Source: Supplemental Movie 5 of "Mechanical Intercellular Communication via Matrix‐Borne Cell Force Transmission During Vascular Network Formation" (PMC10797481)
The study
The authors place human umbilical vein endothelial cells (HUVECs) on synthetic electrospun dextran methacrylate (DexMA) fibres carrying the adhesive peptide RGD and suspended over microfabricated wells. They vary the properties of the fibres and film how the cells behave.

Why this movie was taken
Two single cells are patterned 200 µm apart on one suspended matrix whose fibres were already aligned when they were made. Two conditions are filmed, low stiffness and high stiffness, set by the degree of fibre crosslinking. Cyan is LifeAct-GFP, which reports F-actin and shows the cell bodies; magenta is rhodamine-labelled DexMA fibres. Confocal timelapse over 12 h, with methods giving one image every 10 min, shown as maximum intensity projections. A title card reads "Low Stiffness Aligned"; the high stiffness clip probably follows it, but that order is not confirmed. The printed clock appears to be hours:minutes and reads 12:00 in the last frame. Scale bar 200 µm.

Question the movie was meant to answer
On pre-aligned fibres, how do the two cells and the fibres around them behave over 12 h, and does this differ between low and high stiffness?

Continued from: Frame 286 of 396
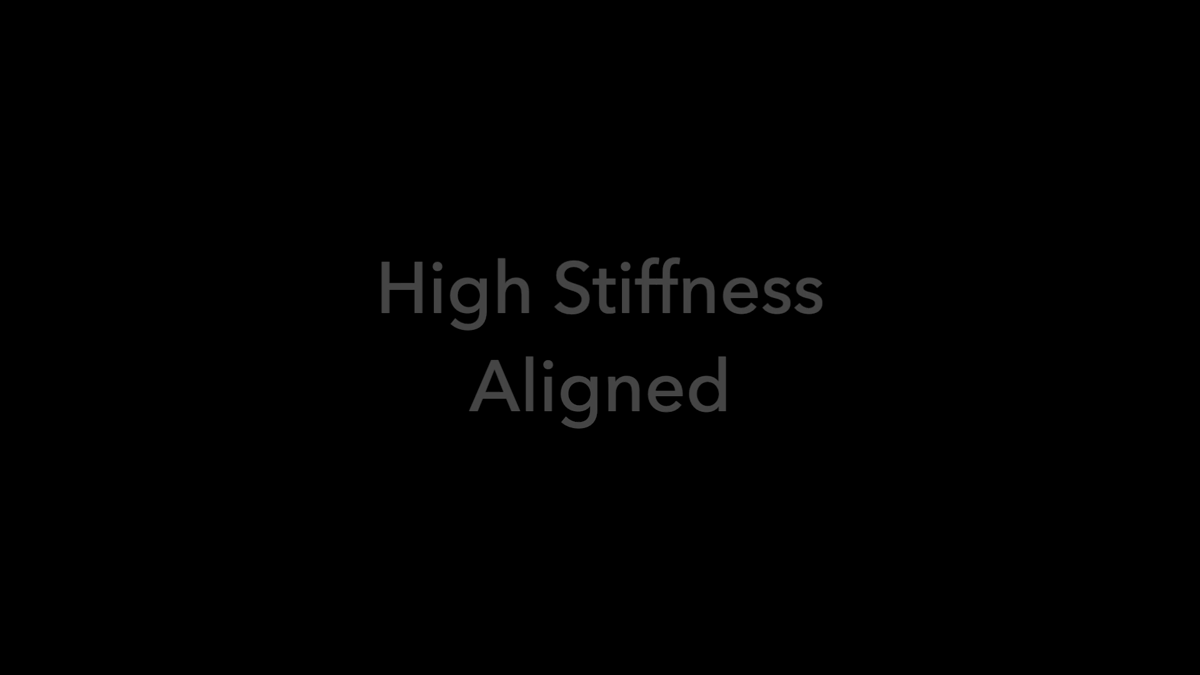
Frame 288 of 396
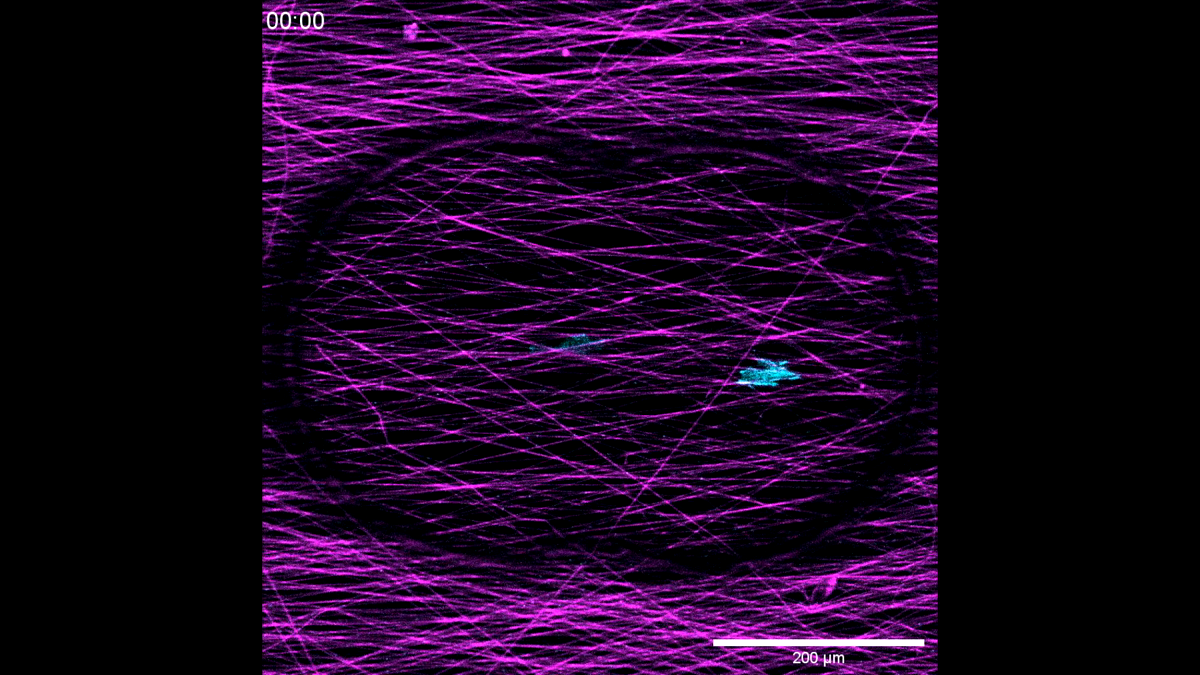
Both endothelial cells have attached to the stiff matrix and begun spreading along the fibres by 00:00, so contact guidance again probably started before filming. They sit about 190 µm apart but offset sideways by roughly 25 µm, so a single fibre need not run beneath both.

The right cell spans several neighbouring fibres, about 60 µm long and 25 µm wide, and its F-actin edge breaks into short spikes pointing along the fibres at both ends, as if each fibre guides its own protrusion. The left cell has a thin process outward and a shorter one toward its neighbour. Its weaker LifeAct signal may reflect lower reporter expression or a thinner cell, not necessarily less actin.

Nearby fibres, including a long oblique one beside the right cell, run mostly straight, and rhodamine is not concentrated in the cell bodies as it was in the soft pair. That fits fibres resisting recruitment, although the cells may simply not have pulled hard yet.

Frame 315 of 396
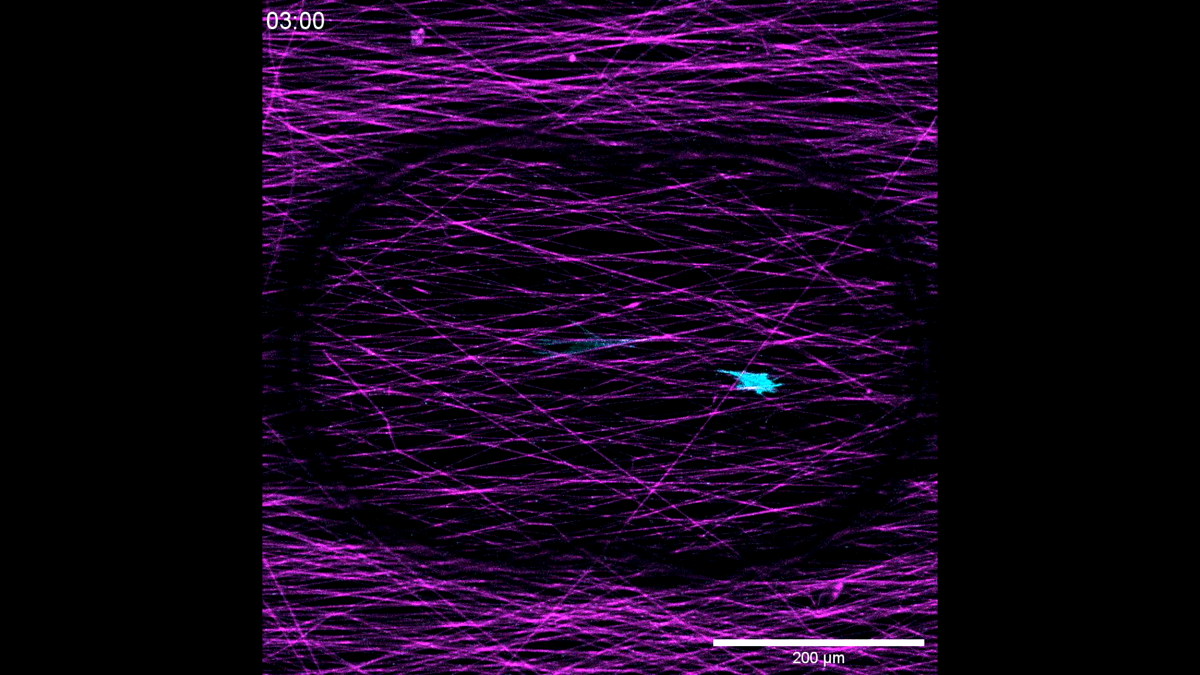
The stiff pair narrows its gap, mostly after 02:00, by crawling and extending along fibres that hold their place. The left endothelial cell first moves inward as a whole: its rear comes forward about 30 µm by 01:40, leaving the cell only about 60 µm long. It then lengthens at both ends, its leading process advancing along a fibre and its rear reaching back, to about 105 µm by 03:00, with a fine oblique branch. This sustained extension fits firm anchorage.

The right cell is less settled. It spreads across several fibres, splits its protrusions between tracks and moves about 20 µm outward by 02:00. It then withdraws its outward spikes and compacts as its body advances nearly 40 µm inward by 03:00, its inward process changing fibres on the way, probably through rear release and contraction. The brighter LifeAct signal may partly reflect a thicker body. Stiffness therefore does not guarantee stable protrusions.

The whole matrix drifts together, including outside the well. Apart from that drift, nearby fibres move no more than about 1 µm even as the right cell contracts, arguing against recruitment. The tips remain about 75 µm apart, on different tracks.

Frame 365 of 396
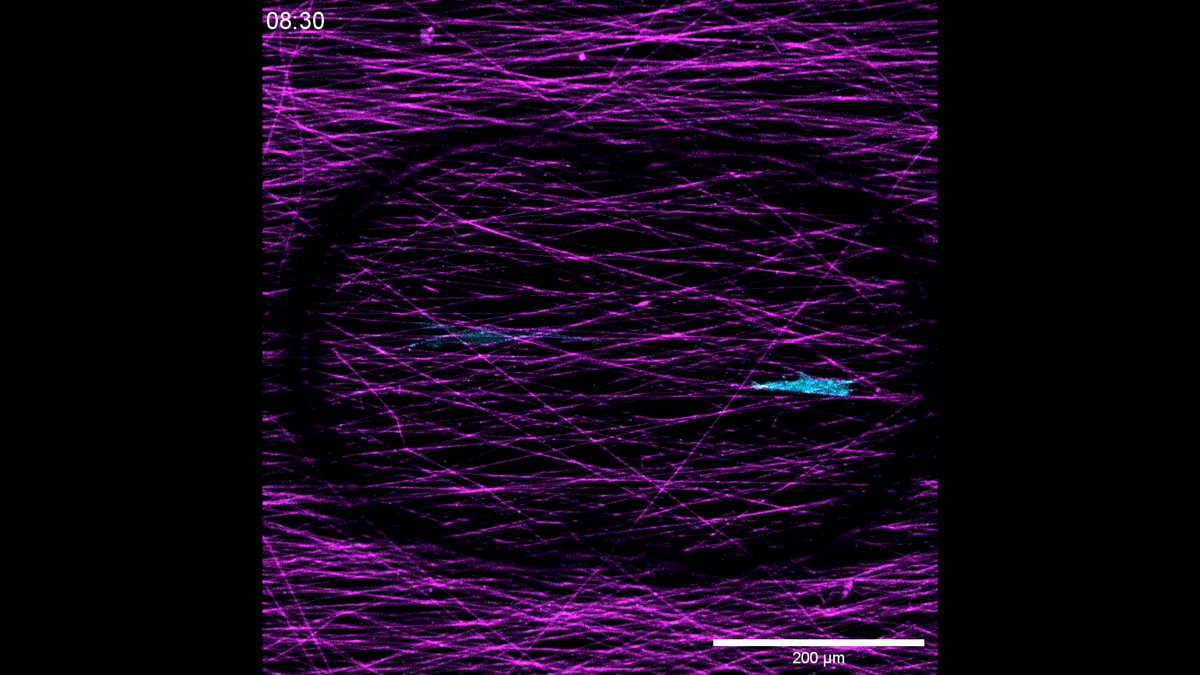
The stiff pair fails to meet: after their closest approach, both endothelial cells lose their inward processes and eventually migrate apart. The tips come within about 60 µm at 03:20. The right cell then withdraws and rounds up to about 30 µm across by 04:00, while the left cell shortens to about 70–90 µm by 04:40. The left cell makes a second attempt, stretching to about 150 µm with a new inward process between 05:20 and 06:20, then loses that too. From 06:40 it moves about 70 µm outward with a forked front, and by 08:30 is about 180 µm long.

The right cell re-spreads in pulses from 04:30, shortens twice more while moving outward, and forms a spindle about 145 µm long by 06:50. Its outer end retracts by 08:30. Its LifeAct signal dims as it spreads, supporting a contribution from cell thickness. Rounding therefore occurs on stiff fibres too, though here it lasts less than an hour.

The cells' nearest tips are now about 140 µm apart. Nearby fibres stay put apart from the shared drift, so the cells probably crawl by making new adhesions in front and releasing old ones. Alignment supplies an axis but not a direction toward the neighbour, and fibres that barely deform may transmit little cue, though random reversal could look the same.

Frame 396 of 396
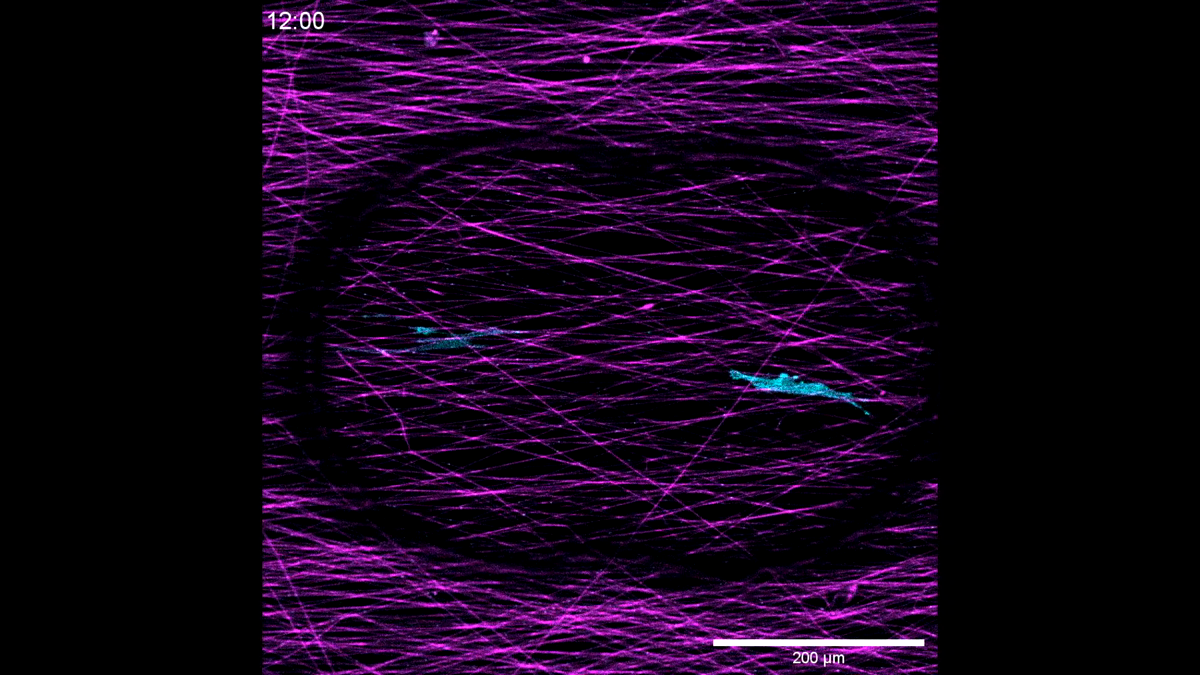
The stiff pair ends without contact: each endothelial cell keeps remodelling on its own tracks, and the gap between their nearest tips widens to about 260 µm at 11:20 before narrowing to about 195 µm. The left cell causes most of this. It withdraws its inward process by 10:30 while its forked front advances along separate fibres, carrying the body more than 50 µm outward by 11:20. It then sends a new process about 40 µm inward and gives back roughly half that distance. By 12:00 F-actin is concentrated in a patch on one outward branch, perhaps where that branch is being pulled in.

The right cell instead cycles in place. It shortens to about 65 µm by 09:10, lengthens to about 150 µm by 10:30, contracts to about 100 µm by 11:20, then re-extends at both ends, its outer process leaving the main fibre direction. Actomyosin probably periodically overcomes its adhesions, so firm fibres did not give it lasting protrusions.

Nearby fibres move by no more than about 1 µm through both contractions, whereas soft fibres shifted about 10 µm and the soft pair met. That contrast fits deformability helping cells find and pull each other in, but one pair per condition cannot exclude chance.

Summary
Endothelial cells grip RGD-bearing fibres, extend F-actin-rich processes along them and pull with actomyosin. Fibre alignment sets the axis of movement, while fibre stiffness probably sets how far the matrix yields. Both pairs were already attached and polarising along fibres at 00:00.

On soft fibres, the cells were mechanically coupled before they touched. When the right cell lost its processes and rounded up at 01:40, both bodies and the fibres beside them sprang apart within 10 min. It stayed round until about 05:00, then extended again, and the compact left cell was drawn about 20 µm inward by 06:00. The leading process reached the left cell by 07:20, and the bodies drew together within the next hour, hauling in fibres from both flanks. The pair then lengthened and shortened repeatedly, briefly lost its visible bridge at 11:20, reconnected by 11:40 and was compact at 12:00.

On stiff fibres, the tips came within about 60 µm at 03:20, but both cells then lost their inward processes, and a second inward extension by the left cell at 05:20–06:20 also failed. The left cell migrated outward with a forked front, while the right cell lengthened and shortened repeatedly. Their nearest tips were about 260 µm apart at 11:20 and 195 µm at 12:00.

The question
The movie answers partly. On soft aligned fibres the cells met, pulled together and moved fibres by about 10 µm or more (frames 90–198). On stiff aligned fibres they approached, reversed and never touched, and fibres moved no more than about 2 µm apart from whole-matrix drift (frames 288–396). Both pairs used the fibre axis, and both included a cell that rounded up and re-spread, so those behaviours did not depend on stiffness here.

That contrast fits deformable fibres aiding contact, but does not prove it. The study's non-aligned pairs (Movie S4) differ the same way: the soft pair meets and gathers fibres, the stiff pair stays apart. In earlier DexMA work, stiffer fibres reduced both matrix reorganisation and endothelial network formation, but so did higher fibre density (PMC6327038). Here there is one pair per condition, the soft pair began on a shared strand while the stiff pair was offset sideways, and the stiff matrix looks denser. Force was not measured.

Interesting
1. The right cell in each condition rounds up and re-spreads without dividing, for over three hours on soft fibres but under an hour on stiff ones. A lone soft-matrix cell (Movie S2) also rounds for hours, so a neighbour is not required. Contractility may periodically overcome adhesion, perhaps through RhoA cycles. The cycling is clear, the cause uncertain. Imaging a RhoA sensor with paxillin, with and without low-dose ROCK inhibitor, would test it.

2. The soft cells tug each other before contact: they recoil in opposite directions at 01:40, and the left cell is drawn inward at 05:20–06:00 without a visible process, then relaxes. I am confident of the movements and fairly confident that tension runs along the shared strand, but not that the cells sense it. Laser cutting the strand, with and without blebbistatin, and a calcium sensor in the partner would test both.

3. Rhodamine is concentrated in the soft cells from 00:00, stays bright there while the fibres outside dim by more than half, and later caps the pair's outer ends, but it is not comparably concentrated in the stiff cells. Soft fibres may be gathered, or fragments internalised. I am confident of the signal but unsure of its meaning. High-resolution z-stacks with lysosome labelling and blocked endocytosis would separate the two.

